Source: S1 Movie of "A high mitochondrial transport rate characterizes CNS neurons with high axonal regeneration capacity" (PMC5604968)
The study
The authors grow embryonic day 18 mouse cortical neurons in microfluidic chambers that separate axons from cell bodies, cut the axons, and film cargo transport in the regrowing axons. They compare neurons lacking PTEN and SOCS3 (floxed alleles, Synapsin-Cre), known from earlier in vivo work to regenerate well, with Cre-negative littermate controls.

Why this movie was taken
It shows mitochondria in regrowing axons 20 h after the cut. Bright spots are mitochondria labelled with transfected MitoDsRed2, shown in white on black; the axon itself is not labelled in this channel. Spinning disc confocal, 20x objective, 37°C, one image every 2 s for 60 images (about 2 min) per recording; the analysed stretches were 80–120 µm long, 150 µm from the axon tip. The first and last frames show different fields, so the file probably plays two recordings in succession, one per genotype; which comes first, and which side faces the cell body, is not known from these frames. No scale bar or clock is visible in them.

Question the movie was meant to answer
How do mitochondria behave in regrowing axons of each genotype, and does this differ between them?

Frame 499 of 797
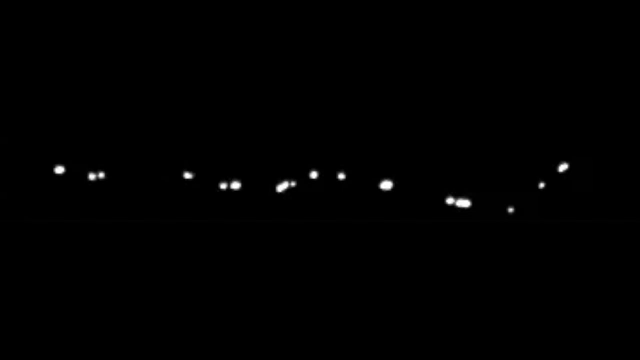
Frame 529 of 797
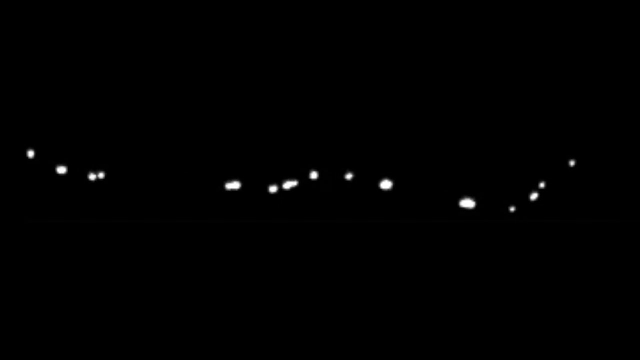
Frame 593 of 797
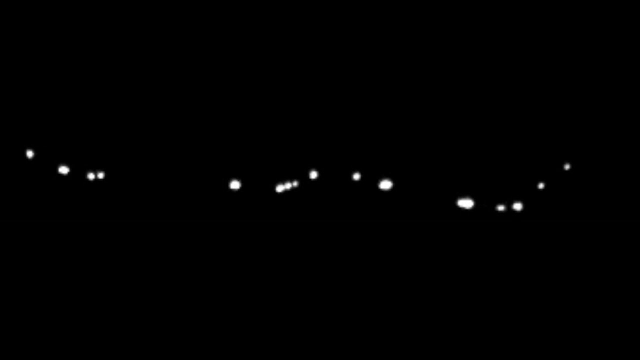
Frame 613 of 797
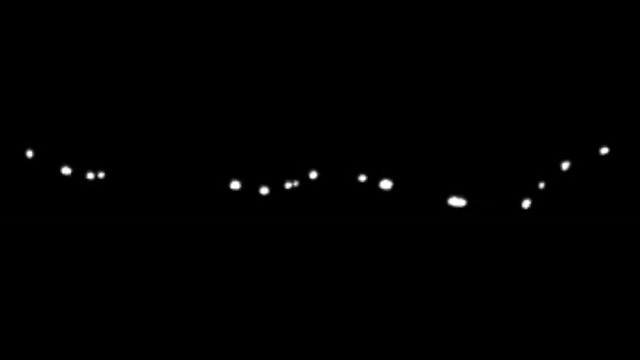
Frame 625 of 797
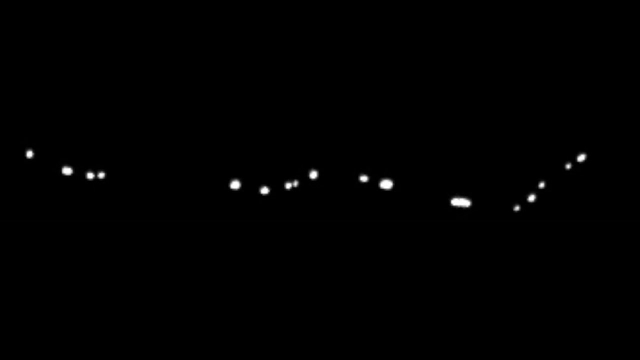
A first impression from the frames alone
A slow, persistent, one-way creep that neither 'docked' nor 'fast run' describes. Seen: over about 84 s this mitochondrion advances nearly steadily toward the large one ahead, covering about 3–4% of the field. The neighbours on either side stay fixed to within the blur. At 80–120 µm per field this is about 3–4 µm, or roughly 0.03–0.05 µm/s, some twenty times slower than the long-range traveller. The traveller passes it near frame 555 and the creep continues. The second mitochondrion from the quiet end and the dim resident shift the same way by about 1 µm, while residents between them do not. Fixed neighbours argue against stage drift, bulk sliding or uniform stretching of the shaft. Inference: candidates are a slipping anchor, a mitochondrion dragged by weakly engaged or opposed motors, attachment to a slowly sliding microtubule or other slow-transport cargo, or actin-based movement. Slow axonal transport is known to run in this speed range. A mobility threshold based on fast runs would score this organelle as stationary, so a genotype effect on creep would be missed. The notes and summary do not describe it.

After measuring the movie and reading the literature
The "creeping" mitochondrion moves in stops and starts
One small mitochondrion in one mutant axon does shift about 4 micrometres in one direction in 90 seconds while its neighbours stay put, but it does so in moderate moves separated by stops, which looks like ordinary stop-and-go transport rather than a steady slow creep.

Untested first: no motor, anchor, microtubule or membrane marker was imaged, and there is one axon per genotype. The movie can show how the organelle moves, not why, nor whether genotypes differ.

The first reader saw a small mitochondrion in the PTEN/SOCS3-deleted axon creep steadily one way, neither docked nor running. The displacement is real; the steadiness is not. Of the reader's three examples, all end further along; the two that can be tracked move in steps, and the third is too often crossed by traffic.

With repeats removed there are 60 images at 2 s. The main mitochondrion moves 25.7 px, reaching rest at about 90 s. With the 25 µm bars of S2 and S3 this is about 4.3 µm, an inference. Neighbours on both sides end within a pixel of their start, so drift and stretch do not explain it; other residents move the opposite way.

The path is a staircase: still at 20-34, 44-52, 72-80 and after 92 s, with moves of 0.6-0.86 px/s (about 0.10-0.15 µm/s) between. The evidence for this needs care. A line fits worse than breakpoints, but three of four fixed neighbours also favour breakpoints, so that fit alone proves little. A stillness test is more telling: 15 of 46 images fall in quiet windows, which steady creep produced in 0 of 2,000 simulations and jittery creep in 0.3-2.0%. The threshold was chosen after seeing the track. The moves are moderate, not fast, so the reader's refutation condition is only largely met. In the control axon, one resident at the frame edge drifts slowly one way; it may be cut by the edge, but it cautions against ruling creep out, and against tying it to the mutant.

The likeliest explanation is ordinary stop-and-go transport (about 80%). An anchor slipping intermittently would look the same. Bulk cytoskeletal flow is about ten times slower and would carry neighbours too.

The source paper states that motile mitochondria alternate between movements and pauses, and its kymographs show similar short shifts in both genotypes. Its average speeds are about 0.16-0.22 µm/s and its median distance in this genotype about 2.3 µm, so scoring this organelle as stationary is doubtful, though the threshold's source was not found. Figs 1, 2 and S1 show no transport. The nearest paper opened, MitoQuant, attributes apparent slow running in cultured cortical axons to unresolved switching. What remains new is one example in a regrowing mutant axon. It scores low.

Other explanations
1. Continuous creep (slipping anchor, sliding microtubule, slow-transport cargo), with or without jitter (about 10%). For: low net speed, one direction; the control edge resident. Against: stillness test 0 of 2,000 for steady creep, 0.3-2.5% with jitter. An intermittently slipping anchor is kinematically the same as stop-and-go and cannot be separated from it here.
2. Bulk axonal flow, stage drift or stretch (under 2%). Against: fixed neighbours; residents that move left (314: -5.5 px; elongated body about 466 to 438); published bulk flow is 13-18 µm/h, about 0.005 µm/s, some 10 times slower. One fixed neighbour (235) has a weak speed correlation (r=0.31, p=0.02, unadjusted); the others do not.
3. Identity swap or fusion/fission with the passer (about 5%). For: they merge at frames 553-559 with a 3 px shift across it. Against: most displacement lies outside the merge; flux about 10,500 before and 11,000 after.
4. Display or tracking artefact (about 3%). Against: repeats removed; the displacement is visible in the raw kymograph.

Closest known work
Nearest: PMC5084152 (MitoQuant; opened). Same: axonal mitochondria of cultured cortical neurons, 37°C, microfluidic chambers; it says apparently slow mitochondria (shallow kymograph lines) are an artefact of unresolved switching, with average running velocities of 0.05-1.0 µm/s, and calls motion above 0.05 µm/s motile. Differs: no injury, no PTEN/SOCS3 loss. Left as new: only that one such example lies in a regrowing PTEN/SOCS3-null axon.
PMC6579510 (opened): zebrafish axons; fast, slow and stationary states, direction kept after pauses, long pauses tied to slow states. Differs: slow bouts are 0.36-0.42 µm/s for about 0.45 s, faster and shorter than here.
PMC5544698 (opened): docked mitochondria carried by bulk flow at 13-18 µm/h. Differs: much slower and coherent across neighbours.
PMC5604968 (source, opened). PMC4930613 (syntaphilin/DISC1 anchoring; listed only, not opened).

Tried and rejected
BIC breakpoint fit as sole proof of steps: rejected, since 3 of 4 fixed neighbours also favour breakpoints. Tracking through the crossing: 36-40 s masked because two spots merge. Dim resident at 510: track captures passers, no step claim. Passing-induced nudge: one event, not pursued. Genotype comparison: one axon each, not testable. Control resident 636: at the frame edge, centroid may be cut, so neither counted as creep nor dismissed. Motor, anchor, microtubule and membrane-marker tests cannot be run on these files. A check used a wrong crop; a check failed and was rerun as a check.

